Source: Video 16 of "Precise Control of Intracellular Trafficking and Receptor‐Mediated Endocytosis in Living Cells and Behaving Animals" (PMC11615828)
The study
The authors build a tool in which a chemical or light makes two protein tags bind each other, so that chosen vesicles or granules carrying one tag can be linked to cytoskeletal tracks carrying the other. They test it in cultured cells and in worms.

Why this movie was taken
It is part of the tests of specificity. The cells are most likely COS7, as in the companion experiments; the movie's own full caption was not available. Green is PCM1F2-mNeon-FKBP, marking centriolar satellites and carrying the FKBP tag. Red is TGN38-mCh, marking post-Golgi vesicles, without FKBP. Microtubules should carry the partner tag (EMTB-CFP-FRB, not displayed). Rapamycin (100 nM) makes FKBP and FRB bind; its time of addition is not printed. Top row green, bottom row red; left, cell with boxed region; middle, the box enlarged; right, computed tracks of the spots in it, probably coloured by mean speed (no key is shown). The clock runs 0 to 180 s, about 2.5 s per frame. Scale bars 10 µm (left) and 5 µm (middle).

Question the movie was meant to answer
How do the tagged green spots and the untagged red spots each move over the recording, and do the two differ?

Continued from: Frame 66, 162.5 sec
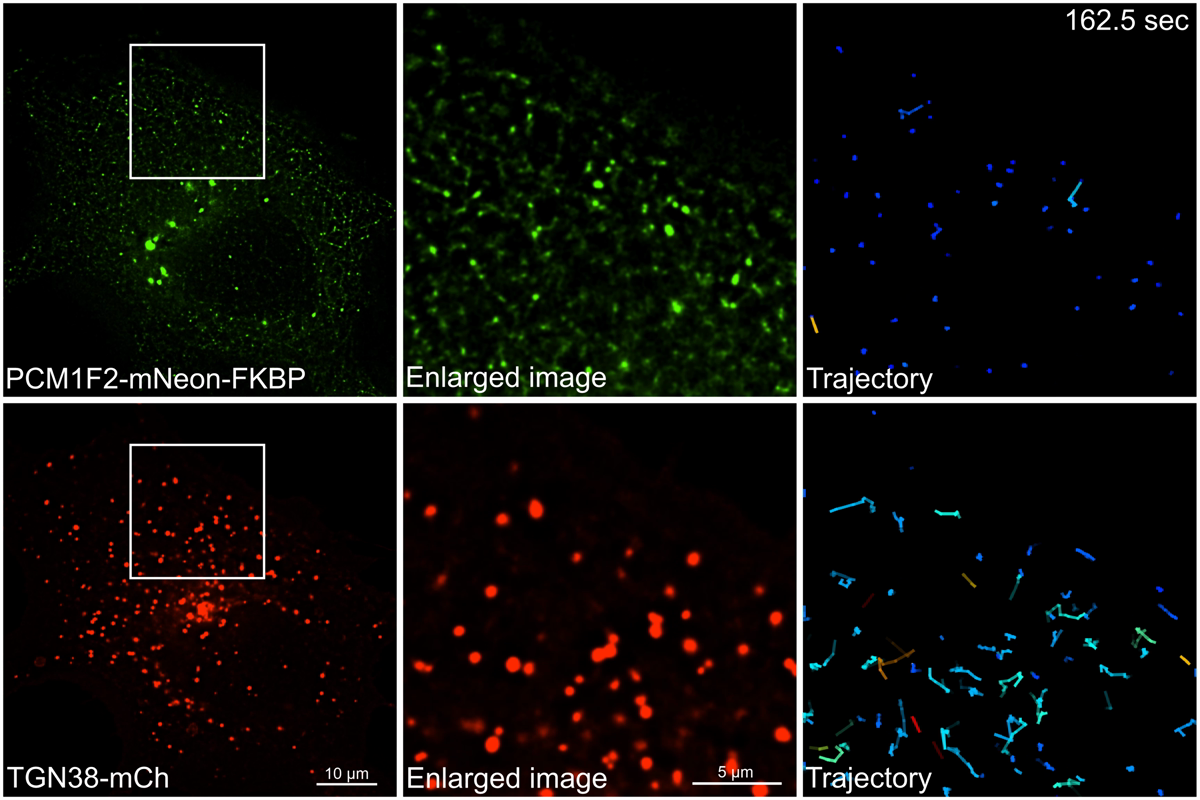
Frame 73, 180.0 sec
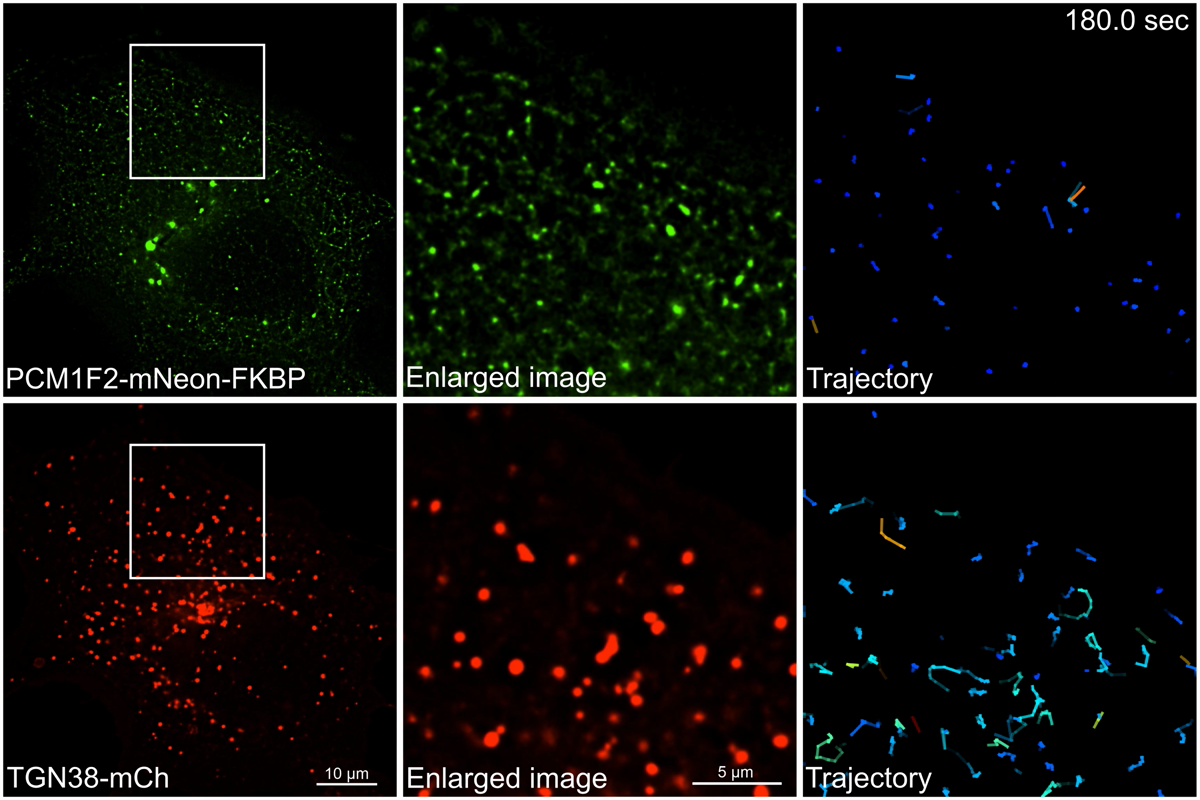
TGN38 vesicles are still being transported as the recording ends, while the satellites remain held. One large carrier near the cell edge, probably the one that had rounded up, moves about 1.9 µm in 2.5 s (near 0.75 µm/s), passing a small stationary vesicle. It then slows, turns and comes back around the vesicle's other side, taking another step of over 1 µm by 180 s. Its path of about 7 µm suggests motor reversal or switching between crossing microtubules. Deeper in, a small vesicle joins an elongated cluster and the outline becomes continuous, but fusion cannot be told from overlap.

Most prominent satellites stay within about 0.2 µm and most tracks remain points. A few new links of about 1 µm show that restraint is not complete, or that dim granules are mislinked.

In this cell, the tagged satellites lost most of their baseline mobility after rapamycin while untagged vesicles kept running, which strongly supports selective tethering, probably to the undisplayed microtubules.

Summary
Centriolar satellites and TGN38 vesicles share a cytoplasm in which microtubule motors normally move cargo in short runs between pauses. From 0 to 87.5 s, before rapamycin, both moved, and satellites moved more: prominent ones typically shifted about 0.3 µm per 2.5 s, with about a third of steps above 0.5 µm, against about 0.15 µm and 11% for TGN38 vesicles. Some TGN38 carriers ran 4 µm at up to 0.7 µm/s. Rapamycin was labelled at 90 s to bridge PCM1F2-FKBP to EMTB-FRB. By 92.5 s the diffuse PCM1F2 haze had broken into fine granules near the cell edge, then deeper, probably through capture on microtubules. Satellites began to stop between 92.5 and 95 s and were arrested by about 100 s, thereafter moving about 0.05 µm per 2.5 s to 180 s, with a few unexplained 1 µm links among dim granules. TGN38 vesicles kept pausing, turning and running, including about 8 µm between 127.5 and 147.5 s, so their motors and tracks still worked.

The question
The two populations differ both before and after rapamycin, in opposite senses. Before it, satellites are the more mobile; from about 100 s they are nearly fixed, while TGN38 steps are much as before apart from a brief dip at about 97.5–112.5 s. The displayed satellite tracks become points only by 127.5 s because old tails fade slowly. The movie answers clearly, for this cell, that tagged satellites become restrained and untagged vesicles do not. It answers only partly why: microtubules are not displayed and this recording has no drug-free or FKBP-free satellites. Other recordings of the study help: a companion cell with PCM1F2-FKBP and untagged peroxisomes shows the same haze-to-granule change and arrest about 15–25 s after rapamycin, ending in a filament network, while control vesicles (DMSO, or TGN38 without FKBP) stay mobile. Selective tethering is the best explanation.

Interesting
1. PCM1F2 haze became fine granules from the cell edge inward, within seconds and together with the onset of arrest. A soluble or small-granule pool may be captured first where the cell is thin and drug arrives soonest. I am fairly confident of the order, less so of its cause; the true addition time may also differ slightly from the label. Image EMTB-CFP simultaneously with faster frames, use FRB-free cells, and measure exchange by FRAP.

2. TGN38 carriers ran as far after rapamycin as before, although PCM1F2 probably decorated the microtubules. Either decoration is sparse enough to pass, or carriers switch tracks, as the turns by 147.5 and 180 s suggest. The brief fall in large TGN38 steps just after capture could be crowding or chance. Confidence is moderate to low; compare run lengths across EMTB and PCM1F2 expression levels with microtubules visible.

3. TGN38 vesicles repeatedly stopped beside other vesicles, then some separated again. These may be transient contacts, shared microtubule crossings or chance overlap in a crowded region. Confidence is low; test against randomised positions, with faster super-resolution imaging and content-mixing reporters to detect fusion.

